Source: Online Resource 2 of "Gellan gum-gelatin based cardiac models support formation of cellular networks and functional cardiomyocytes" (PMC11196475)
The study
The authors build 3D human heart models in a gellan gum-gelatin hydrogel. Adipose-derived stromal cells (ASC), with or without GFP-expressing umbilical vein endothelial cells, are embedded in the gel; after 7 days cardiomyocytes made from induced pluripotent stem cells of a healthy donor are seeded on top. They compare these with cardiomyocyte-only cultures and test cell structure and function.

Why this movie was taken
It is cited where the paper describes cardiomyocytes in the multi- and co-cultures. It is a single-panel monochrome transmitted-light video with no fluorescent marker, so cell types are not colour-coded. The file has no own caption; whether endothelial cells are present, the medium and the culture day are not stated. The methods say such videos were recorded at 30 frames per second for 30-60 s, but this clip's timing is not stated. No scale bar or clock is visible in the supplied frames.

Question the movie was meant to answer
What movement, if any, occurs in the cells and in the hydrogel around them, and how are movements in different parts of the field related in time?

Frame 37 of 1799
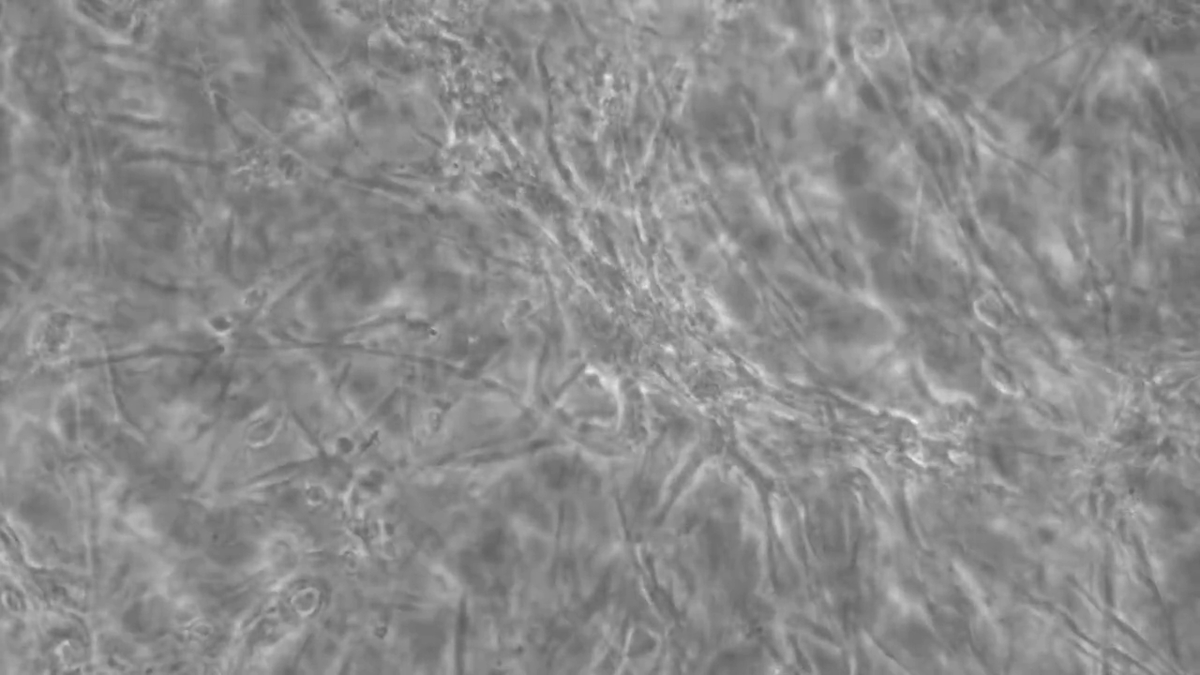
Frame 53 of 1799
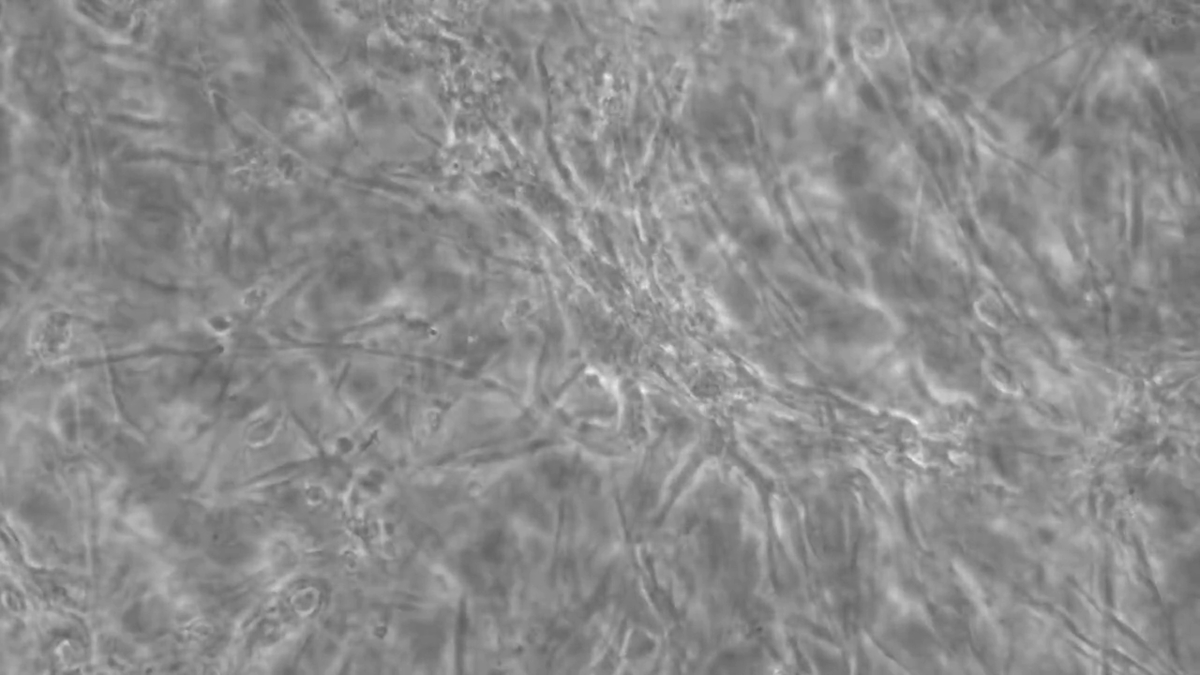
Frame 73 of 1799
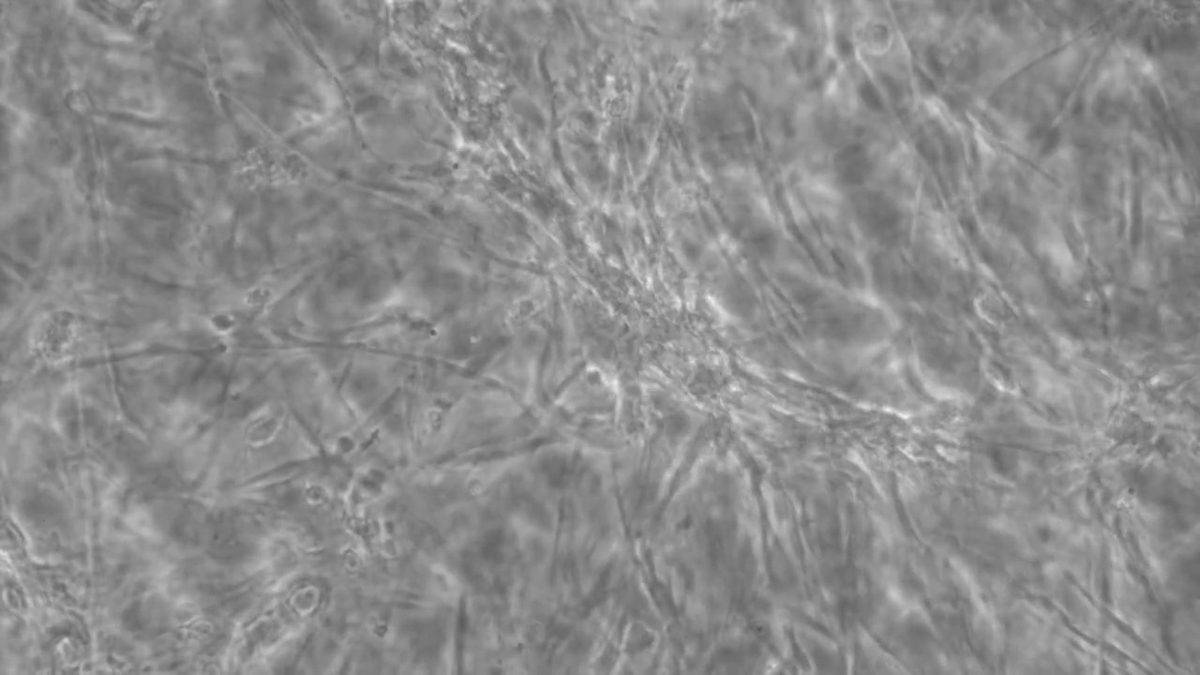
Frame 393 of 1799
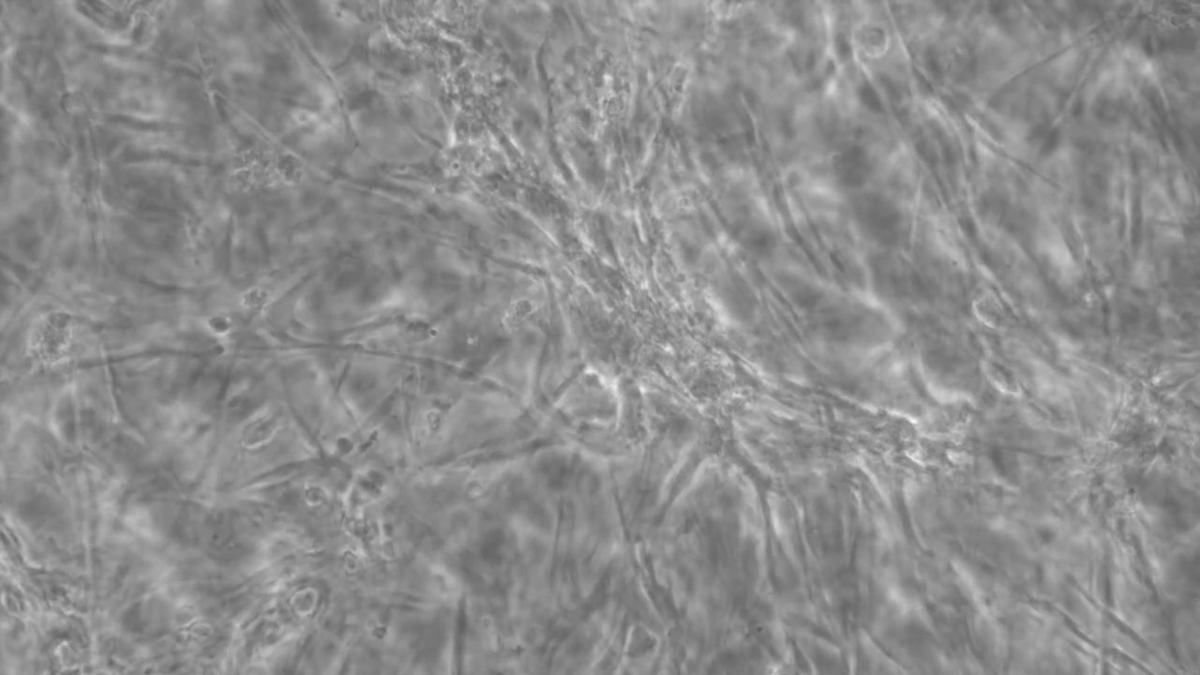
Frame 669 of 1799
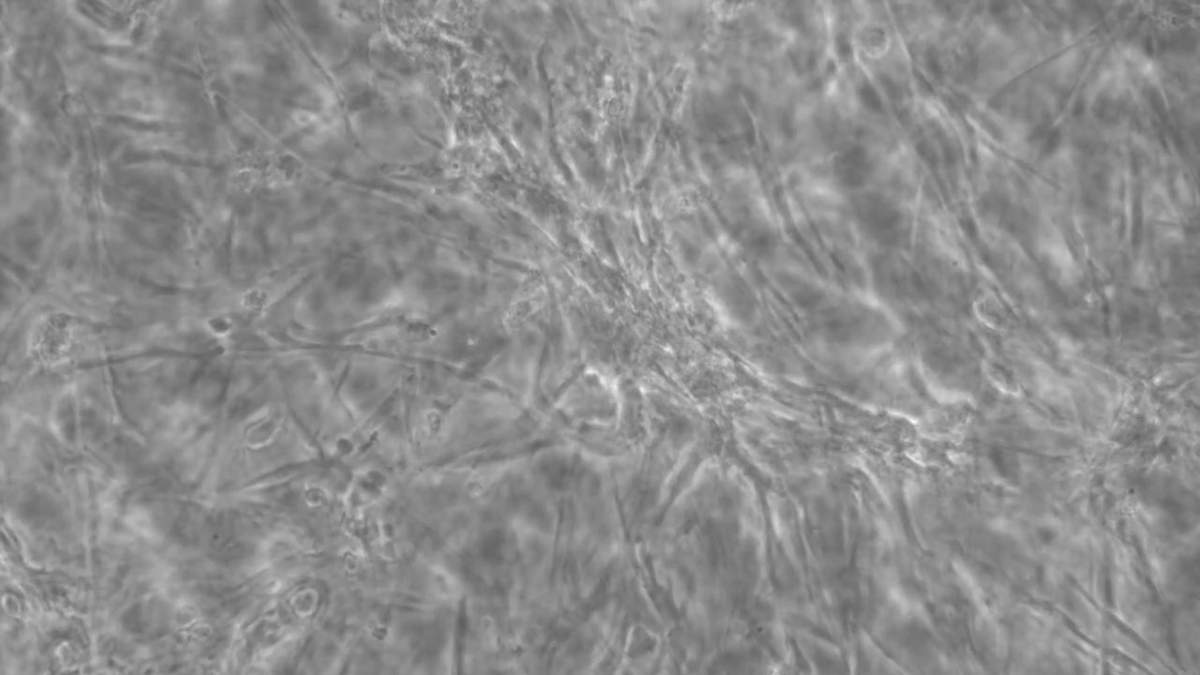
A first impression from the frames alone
A second focus compacts from several sides in step with the strand and moves more than the tissue linking them. In the frames, the far cluster's cells draw in from several directions during each beat, and the notes put their shift at two to four times that of the bridge cells. Passive pull from the strand alone should fade along the bridge and point one way. Inference: two contracting cardiomyocyte groups share one rhythm across tissue that looks weakly contractile. Stromal cells, a cardiomyocyte track at another depth, or mechanical load could synchronise them. The background does not describe coupling between separate foci.

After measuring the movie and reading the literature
Second patch contracts in step with main strand
In one movie of a gel seeded with human heart cells, a patch of tissue at the edge of the field drew together from three sides in 19 of 19 beats measured, in time with the main beating strand, most simply because both belong to one connected heart-cell network, although no cell type or link was tested.

No test of mechanism was possible: this movie carries no marker, no calcium signal and no perturbation. What follows is motion in one field, with 19 of 25 beats measured.

Beating cardiomyocytes drag a soft gel, so a moving region need not be contracting. The question is whether the cluster at the right edge shortens by itself or is only pulled by the central strand.

The movement is real. The strand arm shifts about 15 px, the bridge 2-4 px and the cluster 5-8 px, against noise of 0.3 px. Motion falls, then rises again with distance. The cluster's north moves down-left, its south up-left and its east left. The vectors meet near x=1050, y=420 with 14 degrees misfit, against 33 degrees if aimed at the strand tip. The patch converges in 19/19 beats: -12% at its deepest point, -5.6% over its whole box, against about zero in quiet gel. The gap beside the strand arm stretches by 11% along x.

Several results go against the first reader's picture. Nothing moves clearly away from the strand, so cells come from three sides. The shift ratio is 1.4-3.5 by tracks and 1.5 by regions. The meeting point lies in the near bridge, which converges as much as the cluster (-6.6%, 19/19), so the bridge is not shown to be weakly contractile. The map has 13 minima, one of -11% where I identified no cluster, so depth mixing may shape part of it. The frame edge cuts the cluster.

Half-rise times agree within a frame, but this sampling cannot separate electrical from elastic coupling. Half-fall varies from -1 to +5 frames within the cluster. Small early shifts over much of the field precede the strand; I infer that unseen tissue starts first.

The ordinary explanation, about 65% likely, is one connected cardiomyocyte network. Day-16 co-culture stains show troponin-positive nodes joined by troponin-positive cords. In the multiculture calcium movie three of four patches share a rhythm; in the 3D monoculture movie none of three bodies do. These are single movies, so no effect of culture type is claimed.

The source paper states that cardiomyocytes pull the gel in a synchronised manner here but describes no second focus. Fibroblast-bridged synchrony (PMC3123623) and mechanical synchrony (PMC8313529) are already known. What remains new is a local map of one second contracting patch: a modest case of familiar behaviour. Troponin staining through depth and calcium imaging with contraction blocked would decide.

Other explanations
1. Two cardiomyocyte groups coupled through non-contracting stromal cells (the reader's main reading), about 12%. For: the stretched gap. Against: the near bridge converges as much as the cluster, nothing identifies its cells, and troponin-positive cords join such nodes in Fig. 4. Frames sampled every third cannot test conduction delay.
2. Mixed depths, out-of-plane motion or compression creating part of the pattern, about 10%. For: a vertical seam near x=975, inside the stretched gap; a -11.3% minimum without an identified cluster. Against: opposed vertical motion of the cluster's north and south (+4.1 and -6.9 px) in tracked texture.
3. Passive pull by the strand alone, about 7%. For: every part has a leftward component. Against: displacement rises again beyond the bridge, vectors miss the strand tip by 33 deg, and convergence is seen in 19/19. A soft inclusion could still give some convergence; not modelled.
4. Mechanical entrainment through the gel, about 6%. Known in principle (PMC8313529). Against: in movie 3 one of four patches keeps its own rhythm, in a different sample, so this is weak evidence.

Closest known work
Nearest opened: PMC3123623 (abstract and conclusion passages): two cardiomyocyte networks joined by fibroblasts synchronise, with slower conduction and episodes of lost synchrony. Same: two groups, one rhythm, a possible non-muscle bridge. Differs: on-chip lines with known cells; here cells are unidentified and in a 3D gel.
PMC11196475 (source, opened): same movie, synchronised pulling of the gel stated; foci not separated.
PMC8313529 (selected passages): two human cardiac spheroids synchronise through mechanical coupling alone. Differs: no cell bridge, compression applied, partly irregular synchrony.
PMC8178324 (not opened, abstract only): clusters adopt a common beat interval.
PMC7284308 (not opened, abstract only): iPSC cardiomyocytes and cardiac fibroblasts couple through connexin in microtissues.
Left as new: only a displacement and convergence map of one second site in this gellan gum-gelatin culture.

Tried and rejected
Passive pull alone: disfavoured, not excluded. Drift or noise: 0.3 px null against 5-8 px. Spliced frames: jumps near 451 and 1393 left out. Conduction delay: none beyond one frame at half-rise, and the sampling could not show one. The strand-side bridge leads by 2.65 frames: a distant field site leads too, with early shifts over much of the field, so it does not show that the bridge paces the cluster. 'Bridge barely contracts': withdrawn from my first draft, because its small exx (-1.6%) hides eyy of -5.0%. Uniqueness of the second focus: 13 minima exist. Mechanism tests (calcium with contraction blocked, troponin through depth, cutting the bridge): cannot be run.

